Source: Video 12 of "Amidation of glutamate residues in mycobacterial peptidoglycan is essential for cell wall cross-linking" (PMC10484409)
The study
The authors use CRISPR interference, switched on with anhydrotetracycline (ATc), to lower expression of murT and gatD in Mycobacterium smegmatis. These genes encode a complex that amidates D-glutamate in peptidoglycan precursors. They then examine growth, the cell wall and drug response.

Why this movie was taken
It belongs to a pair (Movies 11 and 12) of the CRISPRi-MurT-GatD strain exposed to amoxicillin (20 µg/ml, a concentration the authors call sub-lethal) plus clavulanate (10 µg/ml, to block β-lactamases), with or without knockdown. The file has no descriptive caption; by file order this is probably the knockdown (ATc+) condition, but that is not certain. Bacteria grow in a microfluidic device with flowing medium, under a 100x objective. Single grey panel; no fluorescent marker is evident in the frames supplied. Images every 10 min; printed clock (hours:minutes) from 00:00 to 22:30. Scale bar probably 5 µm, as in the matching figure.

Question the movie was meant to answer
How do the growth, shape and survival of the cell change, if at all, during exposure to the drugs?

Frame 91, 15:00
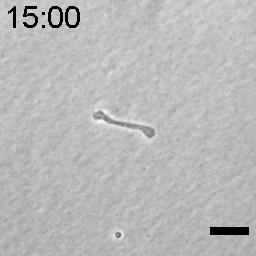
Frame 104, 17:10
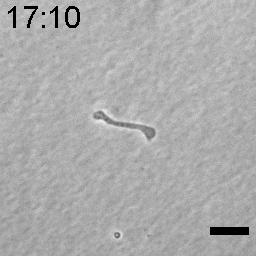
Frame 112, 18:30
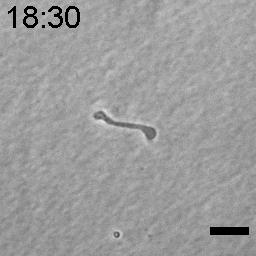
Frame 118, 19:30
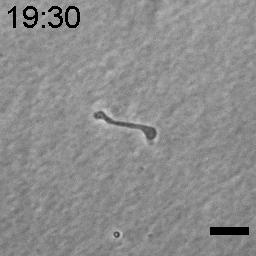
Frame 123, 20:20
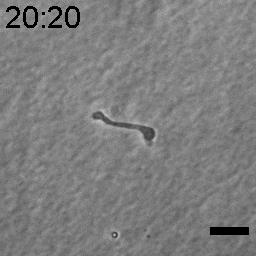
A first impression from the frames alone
The corner that was dense and pointed hours earlier is where the pale nub later sits. Frames: a dense pointed corner is clear by 16:00 and still present at 17:10. By 18:00-18:30 the dense edge is rounder with a faint fringe just beyond it, and by 18:40-19:10 a pale nub occupies the same place. The notes favour a new bleb. A different reading is that cytoplasm withdrew from the pointed corner and left a pale, wall-bounded pocket, so the blunting and the nub would be one event. Either way, the failure site seems to be marked about two and a half hours before the nub and six before the sac.

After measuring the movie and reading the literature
A new bleb, not shrinkage, at bulging pole
In one drug-treated mycobacterium with little MurT-GatD, the pale bump that appears on a swollen cell end at 18:40 lies beyond the old cell edge, which never pulls back, so it is a new outgrowth beside a corner that had protruded more than two hours earlier.

What cannot be tested comes first: there is one cell, one nub, no membrane or wall label, and no other supplied movie that pairs knockdown with drug. Cause and forecasting value stay open.

This bacterium, depleted of MurT-GatD and exposed to amoxicillin-clavulanate, swells at both ends. Is the pale nub on its second pole a pocket left when cytoplasm pulled back from a dense corner, or a fresh bleb?

The corner is real. With frames registered on the slim middle, the apex stands 1.3 px above its shoulders at 17:00-17:10. The later blunting is weak, strongest in two softer frames (18:00, 18:20), and comes mainly from growth of the neighbouring distal flank (75 deg radius 5.1 to 6.1 px, 17:10 to 18:30) while the tip itself also advances (5.9 to 6.4 px).

The reader's own test goes against withdrawal. The dense edge on the corner-nub line moves outward from row 139.4 (17:10) to 139.95 (19:10) and 140.2 at the end; a second registration agrees. Single-frame dips occur, up to 0.5 px at 105 deg, and recover in the next frame. Artificial withdrawals of 1-3 px were recovered. The nub's outer edge is 0.4-0.5 µm beyond the 17:10 tip, and it appears between 18:30 and 18:40. It is best read as an outward bleb.

'The same place' needs qualifying: the nub centre is 0.3-0.4 µm distal to the old apex. From 16:00 the edge at this corner softens to 1.3-3.3 px. A simple blur model gives only 0.6-1.1 px there, so a real pale fringe is likely. But the first pole softens too, to 3.8 px at 14:50 and 1.3-1.6 px later, with no outer nub by 22:30. One of two soft poles made a nub, so softness is not a reliable mark. A larger ring-like sac replaces the nub at 22:00-22:10.

No bulge was seen in sampled frames of the drug-only control or three drug-free movies. The paper reports polar bulging then lysis; Fig. 5I appears to show this cell, flipped, and Fig. S6B gives the condition. It does not describe the stages. Localized blebs at weak mycobacterial wall and protrusion then swelling in E. coli are known.

Verdict: corner and nub confirmed, withdrawal rejected, early marking of the site unresolved in one cell. A membrane dye and a wall label in many cells would decide.

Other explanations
1. Cytoplasm withdraws from the corner, leaving a pale wall pocket (the reader's alternative). For: slight loss of pointedness, a pale fringe in f109-112, and a 0.5 px dip at 105 deg in f109. Against: no lasting retreat, nub outside the old outline, and an injected 1 px withdrawal is recovered. About 4%.
2. Blunting and fringe are focus effects. For: pointedness is lowest in softer f109 and f111. Against for the nub: it persists through usable frames 113-133 while the other faces stay sharp. Explains much of the blunting (about 50%), not the nub.
3. Debris stuck to the pole. For: specks drift in the flow. Against: it stays attached and turns into a larger sac. About 4%.
4. Corner and nub are separate events on a small pole. For: the offset, n = 1, and the soft first pole with no nub. About 45-50%, compatible with the bleb reading.

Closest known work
Nearest opened: PMC10484409 (source): polar bulging then lysis in this very experiment; no stage-by-stage course.
PMC6231781 (opened): M. smegmatis lacking L,D-transpeptidases forms localized blebs at weak, ageing wall, prevented by high osmolarity. Same: local wall weakness and blebs. Differs: old wall, no beta-lactam, wider swellings.
PMC8372035 (opened): E. coli under beta-lactam forms a protrusion in seconds, swells over minutes, lyses. Same: abrupt protrusion then swelling. Differs: Gram-negative, much faster.
PMC10050696 (opened by word search): murT/gatD silencing and beta-lactam susceptibility; no imaging passage found.
PMC3565739 (abstract only): theory of membrane protruding through a wall hole.
Left as new: only the timed sequence in one cell - corner, nub, then sac.

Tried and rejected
Withdrawal and pale pocket: rejected by two registrations, radial outline and injection control. Tip blur as the whole cause of the softening: not supported by a simple blur model, with the limit that its outline came from already blurred images. Softening as a specific forecast: weakened by the first pole. Defocused f93, 98, 102 excluded. Duplicate frames in 96-136: none. Drift: over f104-120 bead and cell registrations agree within about 1.3 px, too little to create a 4 px nub. Falling background (165 to 102, f108-136): subtracted.

